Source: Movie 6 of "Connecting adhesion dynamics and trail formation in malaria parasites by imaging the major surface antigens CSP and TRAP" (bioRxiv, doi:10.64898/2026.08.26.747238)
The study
The authors image fluorescently tagged surface proteins in Plasmodium berghei sporozoites, the mosquito-transmitted malaria stage, to study how they behave during gliding. TRAP is a transmembrane adhesin needed for gliding, thought to link the substrate to the parasite's actomyosin motor.

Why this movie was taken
It shows one salivary gland sporozoite with endogenously GFP-tagged TRAP, with no drug treatment indicated, on a glass-bottom dish in medium with BSA. Orbital ring TIRF excites mainly GFP close to the glass. Three panels show the same field: left, GFP-TRAP in inverted grey (darker means more signal); middle, transmitted light; right, merge with GFP-TRAP in magenta. The clock runs from 00:00 to 02:29 (read as min:s); 150 frames, 1 s apart. Scale bar 5 µm. Movies 6 and 7 are both assigned to the same figure panel, so which of them supplied the panel's stills is unsure.

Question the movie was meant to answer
Where is GFP-TRAP signal found near the glass, and how do its position and intensity change over time relative to the parasite and the substrate?

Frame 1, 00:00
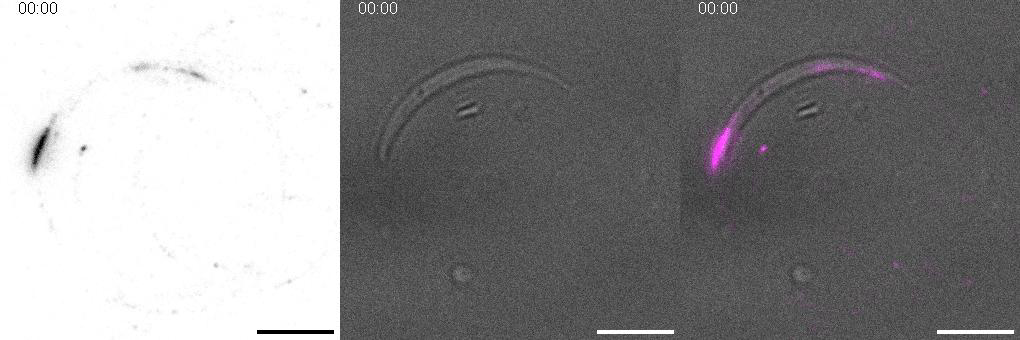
A Plasmodium berghei sporozoite lies on the glass as a slender crescent, the stage that must glide from the mosquito bite through skin to reach a blood vessel. It moves without cilia or changes of shape. In the standard model, secretory micronemes release TRAP onto the surface near the apical end, TRAP's outer domains grip the substrate, and its short cytoplasmic tail couples to actin filaments that myosin beneath the plasma membrane drives rearward. Proteases eventually cut TRAP free, leaving some behind. On flat glass, the curved cell typically glides in circles. The movie tests where TRAP sits close to the glass and whether it stays with the parasite, flows along it or remains on the substrate.

Here GFP-TRAP is strongly uneven: one end carries a dense patch about 3 µm long, a weaker patchy stretch lies toward the other, tapering end, and little signal lies between. The tag marks stored as well as surface TRAP. In fixed sporozoites most TRAP sits in micronemes that spare the nucleus (PMC12583564), so the patch could be stores just under the membrane, and the gap could be the nuclear region or membrane lifted off the glass. Faint puncta off the cell trace curved paths, probably TRAP shed during earlier circling. One still cannot establish whether the parasite is moving now, or which end leads.

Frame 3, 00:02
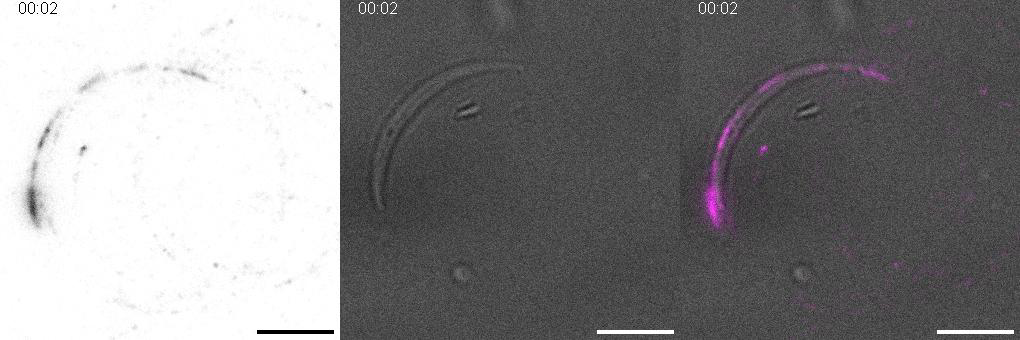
The sporozoite is gliding, with its dense TRAP patch at the leading end. Both tips advance about 3 µm along one arc in 2 s, roughly 1.6 µm/s with the crescent's shape kept. Since sporozoites normally glide apical end first, this is probably the pole where micronemes gather and TRAP is secreted.

TRAP behaves in two ways. The frontal patch and the front edge of the rear patch travel with the parasite, so they cannot be held by the glass; TRAP still stored in micronemes, probably together with unbound surface TRAP, is the simplest reading. Behind each, GFP-TRAP remains fixed to the glass while the body slides over it. In the parasite's frame this TRAP moves rearward, as expected if it is gripping the substrate while the motor pulls, though already released TRAP would look the same. At the back, the tapering tip has withdrawn from GFP-TRAP that stays in place, so some is left behind as a trail, supporting the earlier reading of the curved puncta.

The frontal patch dims and blurs by 00:02, perhaps because the tip is lifting or TRAP is spreading out.

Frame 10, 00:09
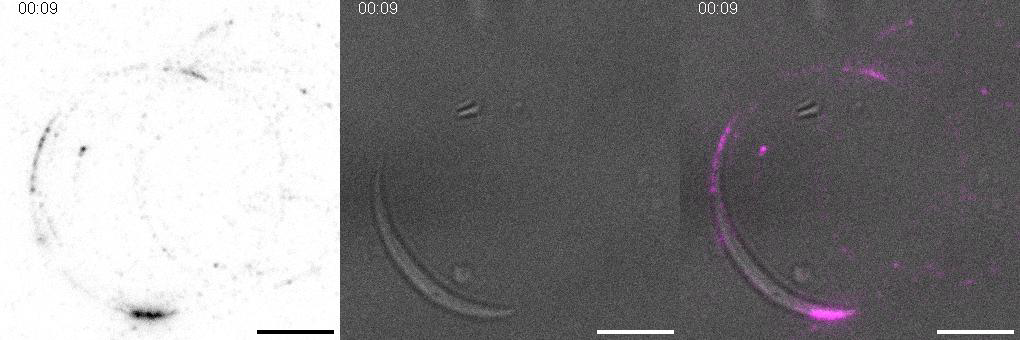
The sporozoite completes about a quarter turn, keeping its crescent shape while both tips advance roughly 12 µm in 7 s (about 1.8 µm/s, somewhat slower toward the end). The frontal TRAP patch stays with the leading end throughout and is compact and strong again by 00:09, so its earlier dimming was temporary, perhaps from brief lifting of the tip.

A second TRAP population stays put on the glass. The stretch just behind the front at 00:02 holds its position while the body slides over it, so it passes to the rear and its upper part now lies behind the trailing tip. It weakens as the tip withdraws, but does not vanish: some TRAP probably leaves with the cell or is lost, and the rest is deposited. The older deposit farther back remains in place, now clearly detached. Fixed TRAP fits substrate-bound adhesin passed rearward, though this cannot show that it bears force.

One faint spot ahead of the rear tip moves forward with the cell, so not all rear TRAP is anchored. The new path behind the frontal patch carries little TRAP, suggesting uneven deposition.

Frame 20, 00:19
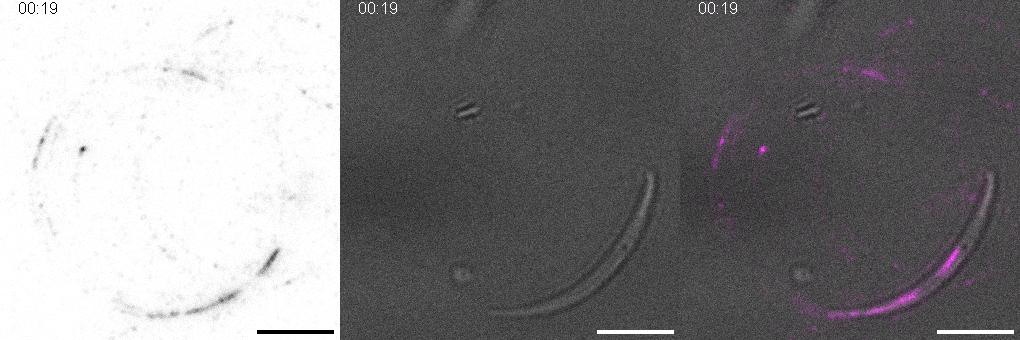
The sporozoite leaves part of its frontal TRAP on the glass and then lifts its tip. Until about 00:14 the patch rides with the leading end; from 00:16 its densest part stays put while the tip runs about 5 µm past it. By 00:19 that TRAP lies under the body as a short streak, at roughly half the peak signal the spot had while the front lay over it, with another stationary streak behind it.

The rest of the patch is not on the glass. It leaves with the tip as a faint, blurred haze at 00:17 and is almost gone at 00:19, just as the front of the body turns about twice as bright in transmitted light. That contrast change points to the front rising out of focus and out of the evanescent field, so the tip probably still holds its TRAP, with no need for rapid rearward loss.

Gliding continues for another quarter turn (about 14 µm), fastest around 00:12–00:14 and slower as the patch falls behind, so frontal contact is not required moment to moment. Anchored TRAP beneath the body could transmit force, though the timing proves no cause. The trailing tip again leaves weak TRAP behind it, while most of the earlier fixed stretch fades.

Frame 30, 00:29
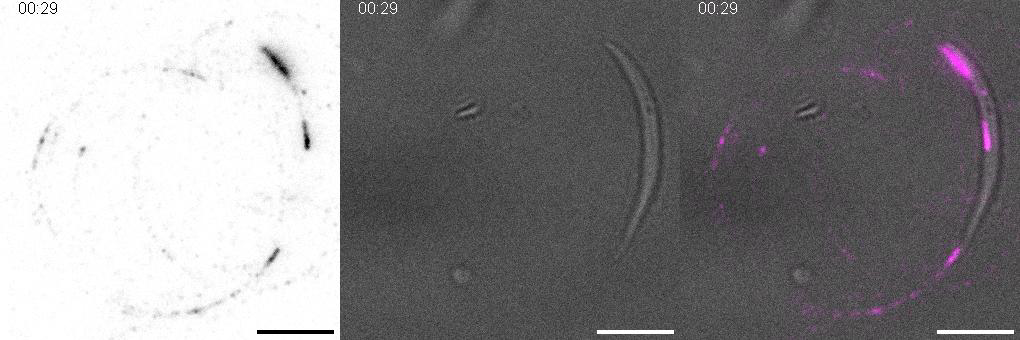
The sporozoite re-forms a TRAP-rich contact at its front, then splits it between tip and glass. The nearly TRAP-free tip of 00:19 carries an intense patch by 00:21, with a diffuse halo reaching rearward, and the front's raised contrast in transmitted light then fades. Appearing this quickly, the patch reports a raised, already TRAP-loaded tip touching down, though a secretory burst could contribute.

The patch's rear edge stays fixed on the glass from 00:21 while its front advances with the tip. It stretches by 00:24, then separates by 00:26 into an anchored streak and a patch that travels forward. This time the tip stays down and keeps abundant TRAP.

The streak left by the previous frontal patch has not moved, yet now lies at the trailing tip, so one TRAP population has gone from front to rear relative to the cell. TRAP behind it fades to a sparse trail as the tip withdraws. From about 00:26 the tail hardly leaves this streak, and the rear of the cell is drawn out into a thin, straight taper. Over the same seconds gliding slows from about 1.3 to 0.3–0.7 µm/s despite abundant frontal TRAP. The tail is probably still held at the old contact, and this, more than the frontal patch, may be what slows the cell.

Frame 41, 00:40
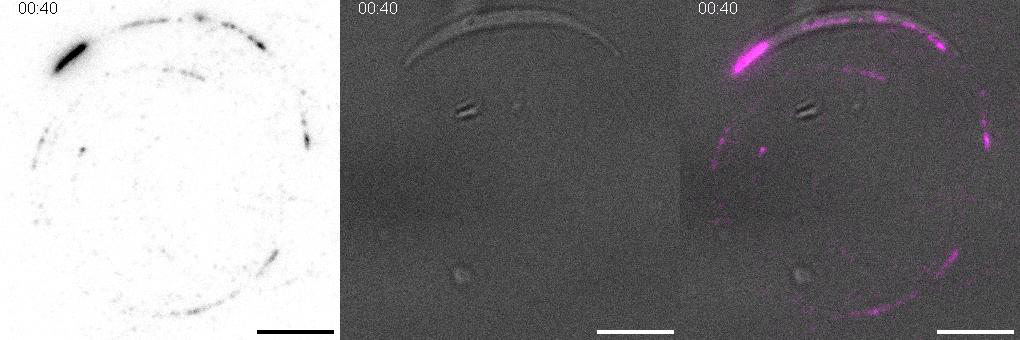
The sporozoite pulls its tail free of the old anchored TRAP and speeds up as it does. Up to 00:30 the rear is still a straight taper ending at the streak laid down near 00:16. By 00:31–00:33 the tip has let go and moves forward at up to 2 µm/s, its free end briefly flared and out of focus, and the tail's curve returns. The front jumps from about 0.3–0.7 to 1.8 µm/s at 00:31 and then mostly keeps 1.2–1.9 µm/s. The timing suggests that the rear anchor, rather than frontal TRAP, had been holding the cell back. The streak loses about 40% of its signal as the tail leaves, and the rest stays.

At the front, TRAP is again left on the glass. The densest spot under the patch at 00:30–00:31 stays fixed as the tip moves on, followed by a chain of smaller spots, and now lies just inside the trailing end. Most of the patch travels with the tip, stretched around 00:33–00:34 and compact again by 00:40, as expected if much of it is stored inside.

The 00:21 streak also drops by about 40% when the tail passes it around 00:36–00:38, and remains as a weaker, broken deposit. A blurred spot ahead of the tail moves with the cell, so it is probably unanchored TRAP.

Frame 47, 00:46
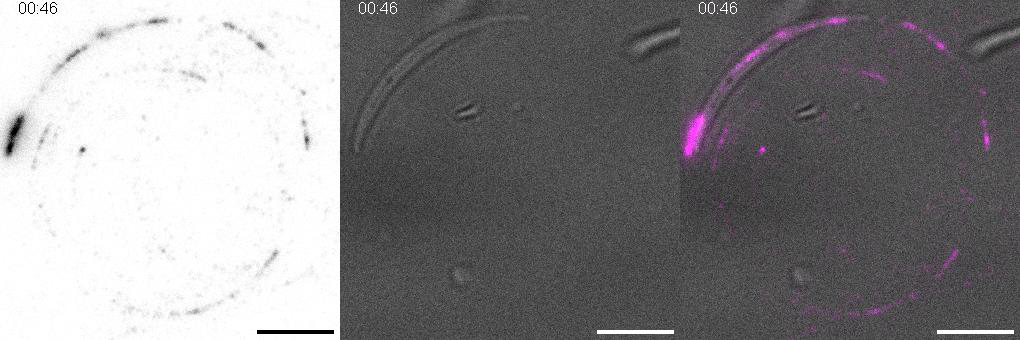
The sporozoite again splits its frontal TRAP pool between glass and tip. From about 00:41 the patch's rear edge stays fixed while the tip advances; the patch stretches at 00:42, narrows behind at 00:43, and by 00:44 has left a weaker, anchored streak joined by a faint line. Most TRAP still travels with the tip, so only a fraction is passed rearward each time, probably the part gripping the substrate or already released.

Gliding rises from about 0.7 to 1.6 µm/s as the patch separates, as if a grip had yielded, but slows to about 0.8 µm/s by 00:46 without another visible split, so handover alone does not set speed.

The earlier chain stays fixed as the tail withdraws, leaving part behind. The blurred spot keeps pace with the body, supporting a mobile TRAP pool, on the surface or inside. The front also runs beside older deposits rather than along them, so the parasite is not retracing its trail here.

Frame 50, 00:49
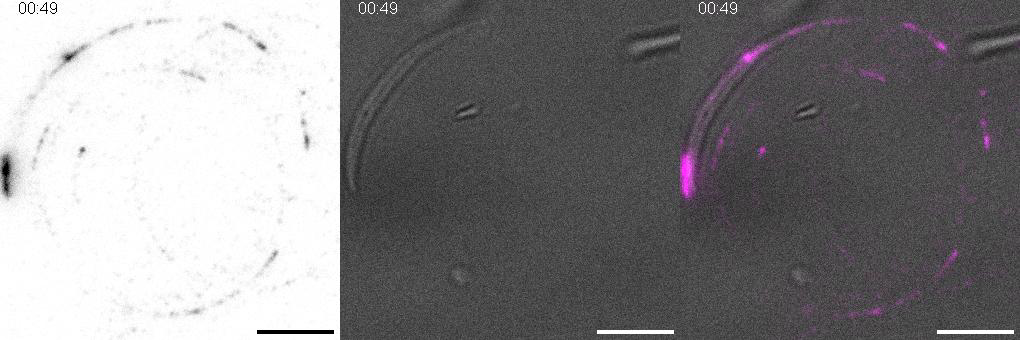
The sporozoite carries its frontal TRAP patch forward intact, without another handover to the glass. Both edges of the patch advance together, keeping it about 2.7 µm long as the tip glides about 2.6 µm, at roughly 1 µm/s easing to 0.6–0.7. Steady gliding is therefore possible while the front loses little TRAP. A halo beside the patch by 00:48–00:49 suggests some TRAP lies above the glass, but the patch now touches the field edge, so its brightness is unreliable.

The blurred spot in the rear half keeps pace with the body and reaches a glass-fixed TRAP streak beneath it at 00:48. The two overlap, so the stronger signal there probably reflects mobile TRAP arriving rather than new anchoring, although the spot may also have come closer to the glass. Seeing both at one site strengthens the case for separate mobile and anchored pools. Surface or internal vesicle location remains unresolved. Nearer the tail, anchored TRAP fades in place as the tapering end withdraws, again leaving a weak trail.

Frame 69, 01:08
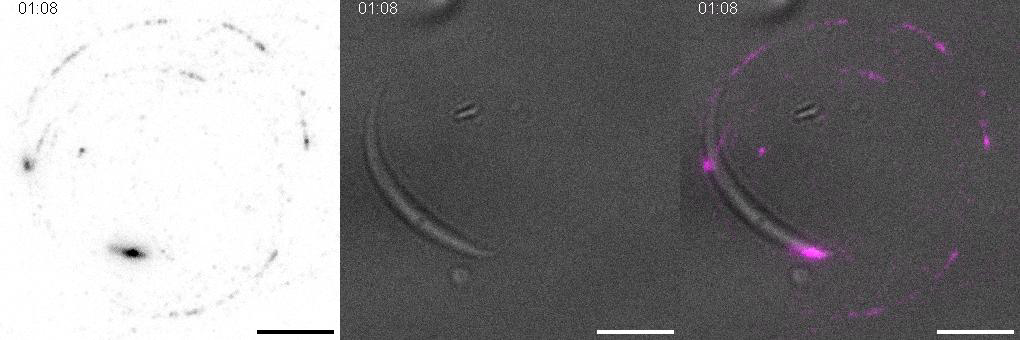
The sporozoite temporarily loses its frontal contact with the glass, then rebuilds it from the tip. The frontal TRAP patch still rides with the tip at 00:52, fades there by 00:55 and is essentially gone by 00:58–01:02, leaving no comparable streak. This favours lifting over the handover seen before 00:19. The blurred rear spot fades too, while the body changes contrast and its front straightens and swings inward, as expected if much of the cell rises. The tail still advances until about 01:02, so weak rear contacts may have sustained movement; part of the tip's displacement is this swing.

At 01:05 TRAP reappears as a compact spot at the tip, and by 01:08 it is an intense patch about 3 µm long with a halo. Its densest part stays where first contact formed while the tip advances about 1 µm, suggesting early anchoring during touchdown, perhaps aided by secretion. Curvature returns, but progress slows to roughly 0.4 µm/s. The rear spot also returns, about 10 µm behind the tip as before, supporting cell-carried TRAP.

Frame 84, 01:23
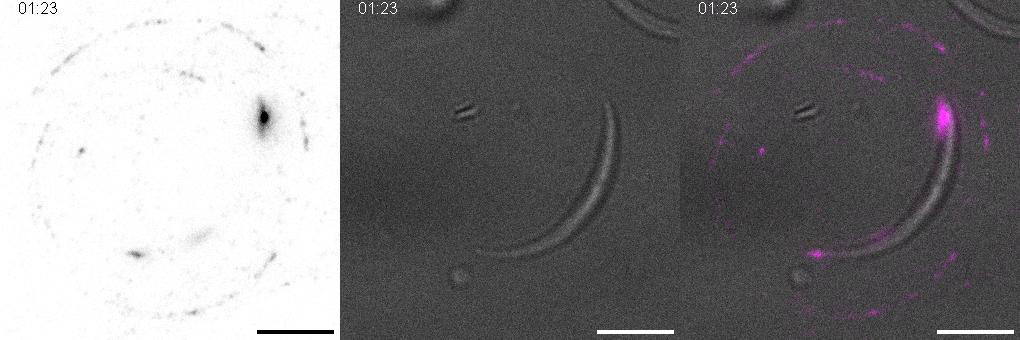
The sporozoite anchors part of its new frontal TRAP contact, glides a full body length over it, then lifts and re-lands its front. The frontal patch lengthens by 01:10 and splits by 01:13 into a fixed streak and a patch carried by the tip. Its densest part has not moved since touchdown, supporting early anchoring. As the patch splits, gliding rises from about 0.5 to 1.8 µm/s, as if a grip had yielded.

By 01:16 the tip's TRAP has faded without leaving a comparable streak, and through 01:20 the front straightens, as expected if it lifts. The only strong contact is then the anchored TRAP under the rear. The tail keeps advancing over it, slowing as the streak nears the trailing tip, so this contact may sustain movement, though weaker contacts cannot be excluded.

By 01:23 curvature and an intense frontal patch return. The blurred rear spot, lost during lifting, also reappears about 10 µm behind the tip, reinforcing that this pool travels with the cell.

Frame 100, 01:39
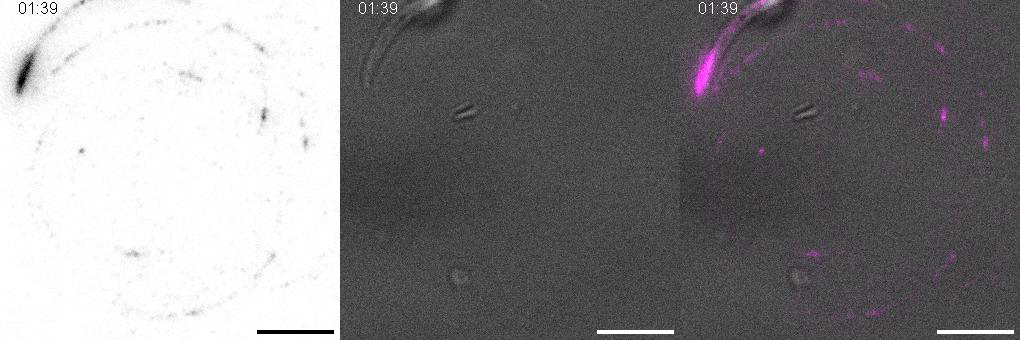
The sporozoite breaks its tail away from one anchored contact while leaving a new one under its front. At 01:24, with the front down and gliding again, the rear is pulled into a straight line whose tip is still near the streak laid down at 01:05–01:08. By 01:25 the tail has sprung about 3 µm sideways, its end thick and out of focus, and over the next 2–3 s it settles back onto the glass. This is what release under tension should look like, though force is not measured. The streak fades to about half over 01:20–01:26, starting before the tail lets go, and the remainder stays.

Most of the frontal patch leaves with the tip, but a compact spot stays at the previous contact site from 01:25, joined to it by a faint line. The body glides on at about 1.1–2 µm/s, with the tip outside the field from about 01:28 to 01:34, so handover and lifting cannot be judged there.

The blurred rear spot reaches the anchored one around 01:28 and by 01:31 has moved beyond, still 4–5 µm ahead of the tail. This passage strongly supports separate mobile and fixed pools, and overlap rather than new anchoring at 00:48. After the tail passes, around 01:33, this anchored TRAP also weakens but persists. The re-entering tip carries an intense 3 µm patch forward.

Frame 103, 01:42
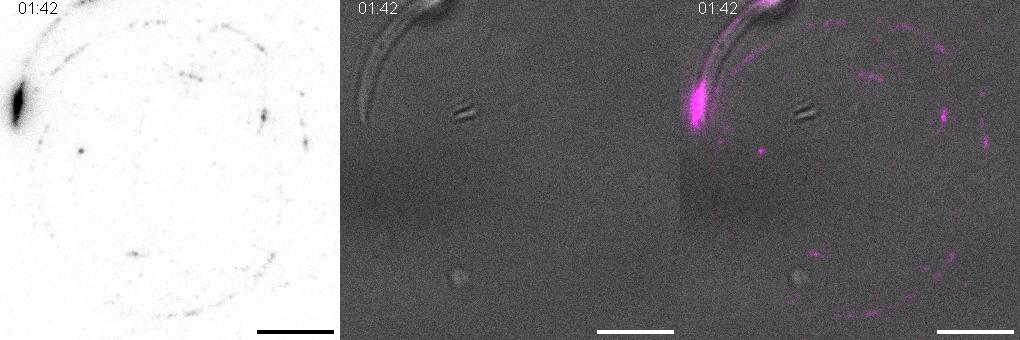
The sporozoite carries its frontal TRAP patch forward as a unit, with no handover to the glass, while gliding slowly. Both edges of the patch advance about 2 µm in 3 s, roughly 0.6–0.7 µm/s, well below the 1.1–1.9 µm/s seen earlier in this lap. The patch stays close to 3 µm long, and its core grows somewhat denser by 01:41–01:42. This could mean that the tip is settling closer to the glass or that more TRAP is being secreted there.

Only weak, diffuse TRAP follows along the body, so this pool is still mostly mobile relative to the glass, as expected of TRAP carried inside the cell. Slow gliding with a dense, unsplit patch also occurred around 00:46–00:49, which keeps adhesive drag at the front possible, but fast gliding with a similar patch at 00:39 shows that abundance alone does not set speed. A tail held by older TRAP, as near 00:29, could also slow the cell; the tail lies outside the field here. Older deposits stay fixed, and the tip passes outside the nearest one rather than retracing it.

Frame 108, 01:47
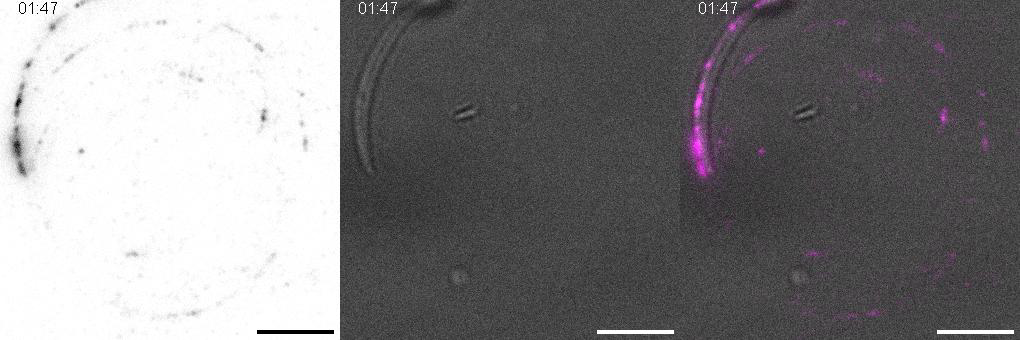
The sporozoite breaks up its dense frontal TRAP patch, passing part of it to the glass and spreading the rest along its front. The patch first advances with the tip, but from about 01:44 its rear portion stays fixed near where the core lay at 01:42. By 01:46 this is a compact anchored spot, with the diffuse remainder moving on ahead. At 01:47 a chain of puncta reaches back along the body, and the frontal pool is weaker and patchier, with a sharp spot at the tip itself. The sharper puncta suggest close contact at several small sites, though settling of the body could also reveal TRAP already there.

The tip advances only about 3 µm, easing from roughly 0.8 to 0.4 µm/s. Unlike the handovers at 00:44 and 01:13, this one brings no acceleration, so the idea of a yielding grip does not hold generally. Several simultaneous contacts might instead maintain drag. The frontal dimming probably combines redistribution with some lifting or loss; the frames cannot separate these.

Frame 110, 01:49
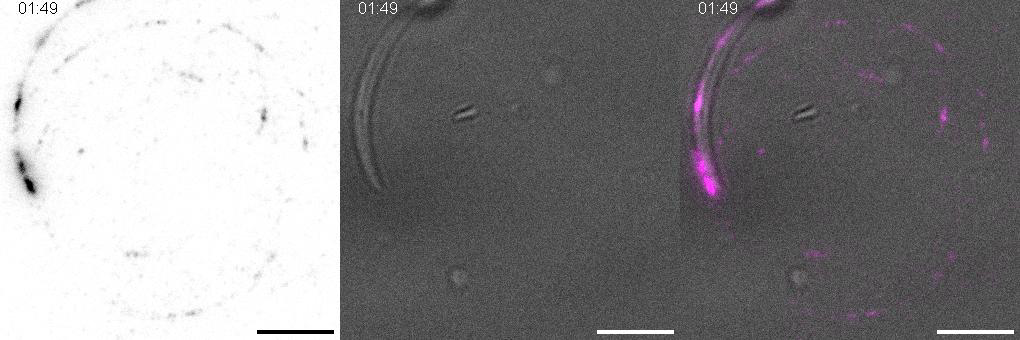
The sporozoite rebuilds a compact frontal TRAP contact while leaving one anchored site behind it under the body. The dispersed pool seen at 01:47 gathers at the tip within 2 s: a dense core forms at the very tip by 01:49, followed by a weaker portion, and the whole patch, about 3 µm long, advances with the cell. Such rapid recovery again fits an already TRAP-loaded front pressing onto the glass, with secretion possibly adding to it.

The anchored spot does not move as the body slides over it. Its signal rises by no more than about a fifth, little beyond the frame-to-frame variation of old deposits, so TRAP there is neither clearly gained nor lost under the body. Most of the neighbouring puncta fade within a second. They were therefore probably brief exposures as the body settled, which weakens my suggestion that several contacts maintained drag. Gliding picks up only modestly, to about 0.7 µm/s.

The blurred rear spot keeps pace about 10 µm behind the tip, further supporting a mobile pool.

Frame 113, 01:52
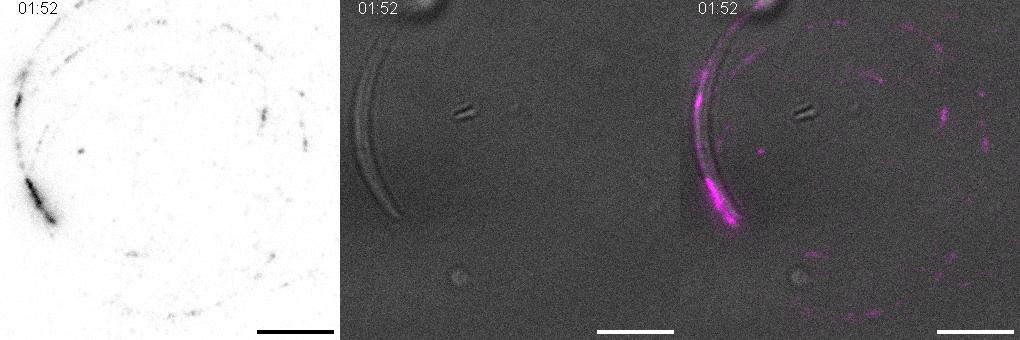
The sporozoite grips the glass with the TRAP core it has just concentrated at its tip, then glides over it. The core stays where it was at 01:49 through 01:51 while the tip advances about 1.5 µm beyond it, carrying weaker TRAP. By 01:52 the core has drawn out into a narrow, sharp streak whose rear edge has barely moved and whose front reaches the tip. This repeats the early anchoring seen after touchdown at 01:08. TRAP probably binds within a second or two of firm contact and is then displaced rearward as the motor pulls the body forward. The smaller halo suggests closer apposition.

No separate streak has broken off yet, and gliding stays near 0.6–0.9 µm/s, so stretching alone brings no burst of speed.

The anchored spot under the body remains fixed and weakens slightly, joined to the front by a faint line. The blurred rear spot advances with the cell to within 2 µm of it, still clearly separate, consistent with a mobile pool.

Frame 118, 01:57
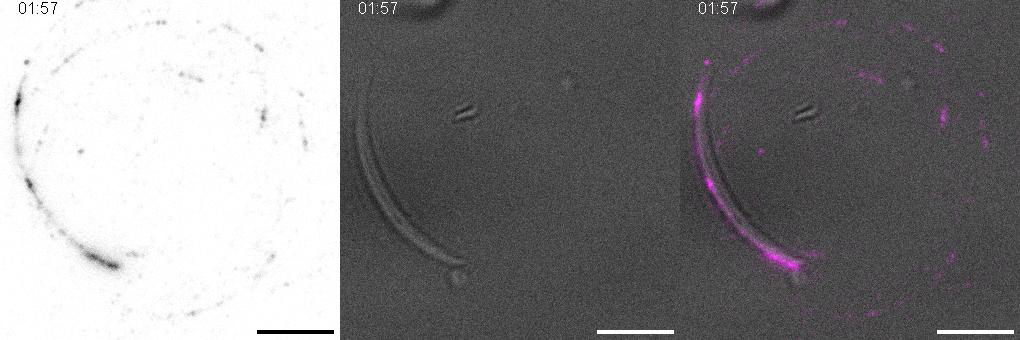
The sporozoite breaks its stretched frontal grip in two, leaving a compact TRAP spot on the glass and carrying most of the pool forward. By 01:53 the rear of the 01:52 streak is a separate spot that then stays fixed and slowly weakens under the body. The TRAP travelling with the tip is initially blurred, then narrows and sharpens by 01:57, probably as the tip settles closer. A beaded line now joins tip and spot, consistent with small portions passed rearward.

Gliding rises modestly to 1.0–1.2 µm/s, then eases to about 0.8–0.9, so any yielding of the grip releases little stored tension.

The blurred rear spot overlaps the older anchored site at 01:53–01:54, moves beyond it by 01:56, and remains about 10 µm behind the tip. The anchored site stays put, repeating the passage at 01:28 and strengthening the case for distinct mobile and fixed pools. The withdrawing tail also leaves a small fixed punctum.

